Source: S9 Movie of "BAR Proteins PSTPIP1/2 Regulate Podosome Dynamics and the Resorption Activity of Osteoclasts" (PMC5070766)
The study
The authors use osteoclasts differentiated from mouse Raw264.7 cells with RANKL, deplete selected proteins by siRNA, and film actin to test what these proteins do in podosomes and sealing zones. Sealing zones are F-actin-rich structures made of condensed podosomes, which osteoclasts form on bone or bone-like surfaces.

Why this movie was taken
It is the PTPN12 siRNA condition; a separate movie shows control cells. PTPN12 is a protein tyrosine phosphatase. Osteoclasts were treated with siRNA, plated on hydroxyapatite-coated (bone-mimicking) discs, infected after 24 h with adenovirus encoding the mRFP-tagged actin-binding domain of ezrin, and filmed 32 h later. The single greyscale panel shows this F-actin marker (brighter means more signal). Widefield fluorescence, 100 ms exposure, 1 frame per min, 30 frames, about 30 min. No clock, label or scale bar is visible in the frames supplied.

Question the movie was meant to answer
In a PTPN12-depleted osteoclast, are actin-rich sealing zones present, and how do actin structures and the cell change over about 30 min?

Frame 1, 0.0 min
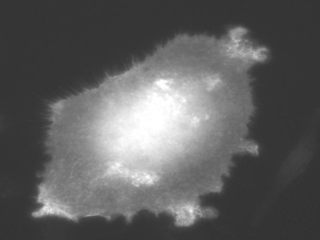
This osteoclast, a large cell formed when RANKL drives precursors to fuse, attaches to a bone-like mineral through podosomes: actin cores with a surrounding actin network, linked to the surface by integrins. In osteoclasts generally, podosomes condense into a sealing zone, a dense actin ring that encloses the patch where acid and proteases dissolve mineral. Podosomes last only minutes, so the ring needs constant turnover, which is controlled partly by tyrosine phosphorylation of adhesion and actin regulators. Removing the phosphatase PTPN12 tests whether that control is needed to assemble or keep the ring.

At the start, the cell is well spread, but its F-actin is split into separate patches, with no closed sealing zone visible. An irregular, grainy band and smaller clusters lie around the cell body, and could be podosome groups or pieces of a ring. Other actin-rich patches fill the corners and blunt protrusions, probably ruffles or adhesive lobes. Fine spikes line much of the margin, either filopodia or retraction fibres, while scalloped edges between anchored points suggest tension. The central glow probably comes largely from the thick cell body in widefield and could hide actin beneath it. One frame cannot show whether the patches are assembling or breaking down.

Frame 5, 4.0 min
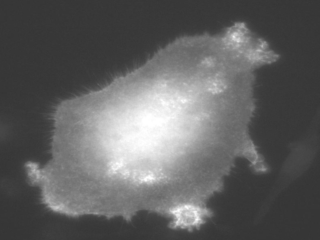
The osteoclast is turning over its actin within minutes, so without a closed sealing zone it can still build new F-actin structures. At the lower-left side, a speck just outside the margin grows steadily into an actin-rich lobe, while the neighbouring pointed corner pulls in and rounds off, losing much of its signal. New actin assembly, probably Arp2/3-driven, and local release of adhesion thus occur side by side. The slender protrusion on the opposite side lengthens.

The lobe at the lower margin reorganises into a small rosette with a dimmer centre. In osteoclasts, podosome clusters become rings by adding podosomes outside and losing them inside, which may be happening here; a folded ruffle is the alternative. This makes a podosome origin for some edge patches more plausible than I first suggested.

Inside, one cluster above the cell body fades and a new one appears nearer the upper-right lobe, while the lower band rearranges but persists. These pieces have not joined into a ring.

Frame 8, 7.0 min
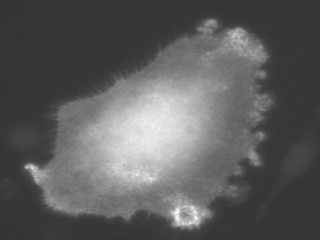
The osteoclast is shifting its F-actin from the interior to the edge, with many small outgrowths instead of one continuous belt. From 5 min, actin-rich lobes sprout along the previously smooth right margin, and another grows from a speck on the upper edge. Their separate, spaced origins suggest local bursts of assembly, probably Arp2/3-driven, with anchored or tense edge between them. Meanwhile the upper-right corner's two points merge into a broad, rounded, granular lobe, and the lobe on the left side narrows into a slender protrusion.

The inner clusters disassemble over the same minutes: one shrinks to a few dots, and the other loosens into a sparse trail toward that granular lobe. The lower band fades but persists. The cell body also dims, perhaps through bleaching or focus, but the clusters lose contrast with their surroundings, so their loss is probably real. Freed actin may feed the new lobes, though this marker cannot trace it.

The lower rosette hollows into a clear, closed ring by 7 min, favouring podosome reorganisation over a folded ruffle. Control osteoclasts of this study also carry closed rings this small, some of which later widen, so this could be a young sealing zone. It is the only such ring in the cell, and whether it matures depends on whether it now widens.

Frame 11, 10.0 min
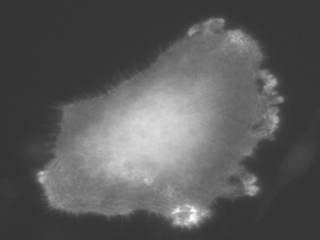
The osteoclast is shifting as a whole, advancing along its right side while the opposite side withdraws, so the cell's centre has moved by about 6% of its length since the start with little change in spread area. The separate right-hand lobes push outward and their tips widen and meet, leaving dark gaps behind them. Actin is brightest near the outer ends, so assembly has probably moved forward with the lobes while their bases lag. Growth is selective: one pointed lobe between two advancing groups shrinks back. The upper lobe spreads sideways along the edge. On the left, the slender protrusion holds until 8 min, then retracts to a bright knob as the nearby margin draws in, suggesting adhesion release and contraction.

The interior band, which had persisted, now breaks down to a few dots, and the granular upper-right lobe loses much of its outer actin. The lower rosette stays ring-like but becomes uneven and does not widen. Just inward of it, a new granular cluster assembles, peaks at 9 min and is already fading at 10 min, so the cell can still start podosome-like groups inside but does not keep this one. Lobes joining at the edge form a protrusive front rather than a closed sealing zone.

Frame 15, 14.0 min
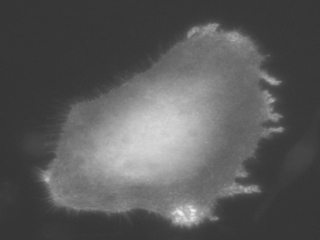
The osteoclast's right-hand front fails to consolidate: its advance stalls, and the joined lobes come apart into narrow fingers. They still hold together at 11 min, then from 12 min their bridges break and the enclosed gaps open into clefts. Several tips keep their reach while the actin around them thins and draws back, suggesting that assembly has dropped except where adhesions still hold, with contraction pulling in the rest. In the lower pair, one lobe shrinks to a stub and the other persists as a finger. My earlier "protrusive front" was therefore short-lived.

The upper lobe flattens toward the body, and the left knob dims as the nearby margin withdraws, leaving long, thin spikes that are probably retraction fibres.

The last inner dots disappear into the cell-body haze. The lower rosette fills with bright grains, becoming a compact cluster by 14 min, while its outer size and F-actin content hardly change. New podosomes inside or inward collapse could explain this. In a control osteoclast of this study, a larger ring also fills with grains as it dissolves, so filling is a normal way for a ring to end and need not reflect loss of the phosphatase. Either way, the ring is not widening into a larger sealing zone.

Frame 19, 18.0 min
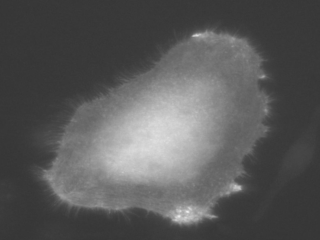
The osteoclast now withdraws around most of its margin, taking apart its edge lobes with almost no replacement. Its right-hand fingers shorten over 15-16 min, shrink to bright knobs by 16-17 min, then mostly fade into an edge lined with fine spikes. The tips themselves move inward, so any adhesions holding them at 14 min have released or slid. The brief brightening is probably actin and membrane compacting during contraction rather than new assembly, and many of the new spikes are probably retraction fibres.

The upper lobe collapses to a thin bright bar, and the granular patch beside it disperses to a few dots near the upper-right edge. The left knob fades as its corner rounds. The lower finger holds longer, then contracts to a stub. The one exception is a narrow spike that lengthens beside the lower cluster up to 17 min.

The lower podosome-like cluster outlasts the rest. It flattens against the edge but keeps its area and about 90% of its F-actin signal, so assembly there still nearly balances breakdown. With no inner clusters reappearing, the cell is losing organised F-actin overall and shows no sealing zone, although the bright body could still hide weak structures.

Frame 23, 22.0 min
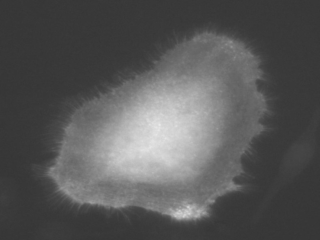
The osteoclast keeps contracting as its last edge lobes are lost. Its margin draws in steadily, costing about 6% of the spread area in these 4 min, no less than in the previous 4 min. The upper bar fades over 19-21 min, the remaining right-hand knobs go, and the lower-right stub thins to a faint spiky point. No new lobe replaces them, so protrusive assembly stays low. Small concave notches persist along the right margin between spiky points, suggesting that a few adhesions still resist the pull while the whole edge moves inward. The left corner draws in too, leaving spikes around it.

The lower podosome-like cluster is now the one prominent F-actin structure, but it has started to fail. It loses its side spike and about a third of its area, and its F-actin signal falls by a similar share while the remaining grains dim only slightly. Grains are therefore probably being lost from its borders faster than new ones form, rather than simply packing together. Near the upper-right edge, a few dots stand out at 19-21 min, possibly individual podosomes, and are fainter but still present at 22 min. Neither site extends into a belt or sealing zone.

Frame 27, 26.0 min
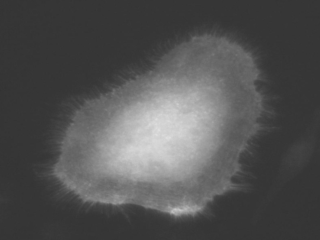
The osteoclast is now dismantling its last prominent podosome-like cluster, as breakdown there outpaces assembly further. Over 22-26 min the cluster loses grains from its inner side and thins into a short bar along the lower edge, with well under half of its F-actin signal left, while the edge beneath it draws in. If compaction alone were at work, the actin should brighten as it narrows. Instead, the cluster shrinks without brightening, so net disassembly probably contributes. The dots near the upper-right edge also fade, so if they were podosomes, they were short-lived.

The margin keeps moving inward at the same pace, again taking about 6% of the spread area in 4 min, most clearly at the left corner, along the right side and along the lower edge. The lower-right stub withdraws, leaving a fan of thin spikes reaching beyond the new edge. This supports retraction fibres still stuck to the mineral, although some spikes could be growing filopodia. A faint actin patch brightens at the lower-left edge, but no lobe, belt or sealing zone forms.

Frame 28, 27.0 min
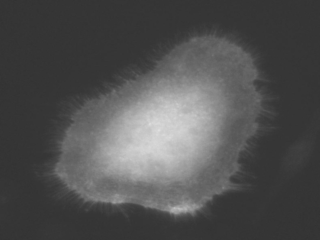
The osteoclast is still contracting, drawing in by a small step that is hard to see in one minute but matches its earlier pace, with nearly 2% of the spread area lost. Its remaining edge actin continues to turn over. The lower podosome-like cluster dims a little further and its grains blur together. Some of that softening could be focus, but the patch farther left on the same edge holds its signal and becomes slightly more compact, so local loss of F-actin is the better explanation. That patch stays small and sends out no lobe, so it could be a few new podosomes or just actin gathered at an adhesion.

Between these two patches the edge stays smooth and concave, with faint lines running roughly parallel to it. These are probably actin bundles under myosin tension, strung between two anchored sites. The spikes around the rest of the margin persist, consistent with remaining attachment to the mineral. No podosome belt or sealing zone is visible.

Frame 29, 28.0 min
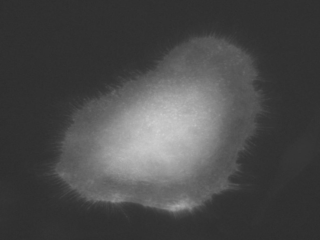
The osteoclast goes on contracting for another minute: its margin moves slightly inward along the right and lower sides, about as fast as before or a little faster, so contraction still outweighs adhesion. The spikes stay around the edge, and the smooth concave stretch between the two lower actin patches keeps its form as it moves in, as expected if both ends are still partly anchored.

The lower podosome-like cluster loses more of its bright edge and becomes a softer patch reaching slightly inward. The whole field, including the cell-free background, dims in this frame, so most of the drop in brightness is not biological. Relative to the surrounding cytoplasm the cluster falls by only about a tenth, which is weak evidence for further actin disassembly there. Fine dots remain scattered over the thick cell body and are probably small actin structures on its upper surface, such as microvilli, although new podosomes beneath cannot be excluded. They do not gather into clusters, and neither lower patch extends toward a belt or sealing zone.

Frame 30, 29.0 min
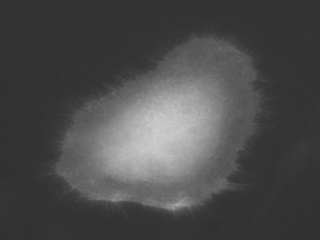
The osteoclast ends the recording still contracting and still attached, as its last podosome-like cluster gives way to a thin streak of actin. The cluster loses grains, mainly from its right-hand side, and what remains is a smoother strand slanting inward and joining the line along the concave edge. It now looks more like a tensed bundle at an anchor site than a group of podosomes. Overall brightness and fine detail in the rest of the cell hardly change in this minute, so defocus is a poor explanation for the cluster's loss and net disassembly is more likely. The margin draws in by another 1-2% of the spread area, which brings the loss since 14 min to about a fifth.

Over 29 min, this PTPN12-depleted cell built lobes, podosome-like groups and one small closed ring, but none was stabilised or widened into a large sealing zone. In a control osteoclast of this study, small rings widen and merge into one spanning much of the cell within about 10 min while the margin stays spread. The defect therefore probably lies in starting, widening or maintaining rings rather than in polymerising actin, though one cell of each kind cannot establish that.

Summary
Osteoclasts grip mineral through podosomes, short-lived actin cores with integrin-linked surroundings, and condense them into sealing zones that enclose resorption sites. This needs continual assembly and breakdown, controlled partly by tyrosine phosphorylation; PTPN12 (PTP-PEST) has been implicated in sealing-ring formation [PMC2266921].

At 0 min, this PTPN12-depleted cell held a grainy inner band, smaller inner clusters and actin-rich edge patches, but no closed ring. From 4 to 10 min it lost most inner structures while building separate lobes, probably Arp2/3-driven ruffles or adhesive lobes, mainly along its right side, and the whole cell shifted that way. A lower-edge patch became a small closed ring by 7 min, and a new cluster beside it lasted only about 3 min. The right-hand lobes briefly joined, then split from 12 min and withdrew by 18 min without replacement, probably through reduced assembly, adhesion release and contraction. The rosette filled with grains by 14 min, held until about 18 min, then shrank to a thin streak by 29 min. From 14 min to the end the margin retracted at a steady pace, costing about a fifth of the spread area. The cell ended smaller and rounder but still attached, with fine spikes, probably mostly retraction fibres.

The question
The movie answers partly. No large or lasting sealing zone is visible at any time. The nearest candidates are the inner band at 0 min, possibly a fragment of a dissolving ring, and the small edge ring at 7-10 min. That ring is as small as the smallest closed rings in control cells of the same study, but it is the only one and never widens. In one control cell, several small rings form and some widen and merge into a ring spanning much of the cell within about 10 min; those rings also break down later, so disassembly itself is not abnormal. Here inner clusters give way to edge lobes (0-10 min), then lobes are lost and the margin retracts (12-29 min), leaving little organised F-actin by 27-29 min. This suggests a problem in starting, widening or maintaining rings rather than in polymerising actin. However, cell-body glow could hide actin, and a few cells without a knockdown measurement cannot show that PTPN12 loss is the cause.

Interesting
1. The rosette closes into a ring by 7 min, then fills with grains instead of widening. A control ring also fills with grains as it dissolves, so the difference may lie in how many rings start and how far they widen, not in how they end. Sure of the shape change, less sure these are podosomes. Test: image cortactin, vinculin and actin by TIRF or confocal, comparing ring number, growth and lifetime in many control, depleted and PTPN12-rescued cells.

2. Lobes on different sides withdraw within about 12-18 min, and the margin then retracts steadily to the end, while a control cell filmed for a similar number of frames keeps its area. This suggests a cell-wide shift from protrusion to contraction, perhaps from Rac toward Rho signalling. The timing is clear; the cause is a guess, and light damage remains an alternative. Test: Rac and RhoA biosensors, ROCK inhibition and lower light exposure.

3. Spikes and a smooth concave edge between two actin patches persist as podosome-like clusters disappear, while the margin keeps moving in. Attachment may shift toward retraction fibres and tensed bundles that slow contraction without stopping it. Attachment seems likely; tension is inferred. Test: label integrin, paxillin and myosin II, then cut the edge bundle with a laser and measure recoil.

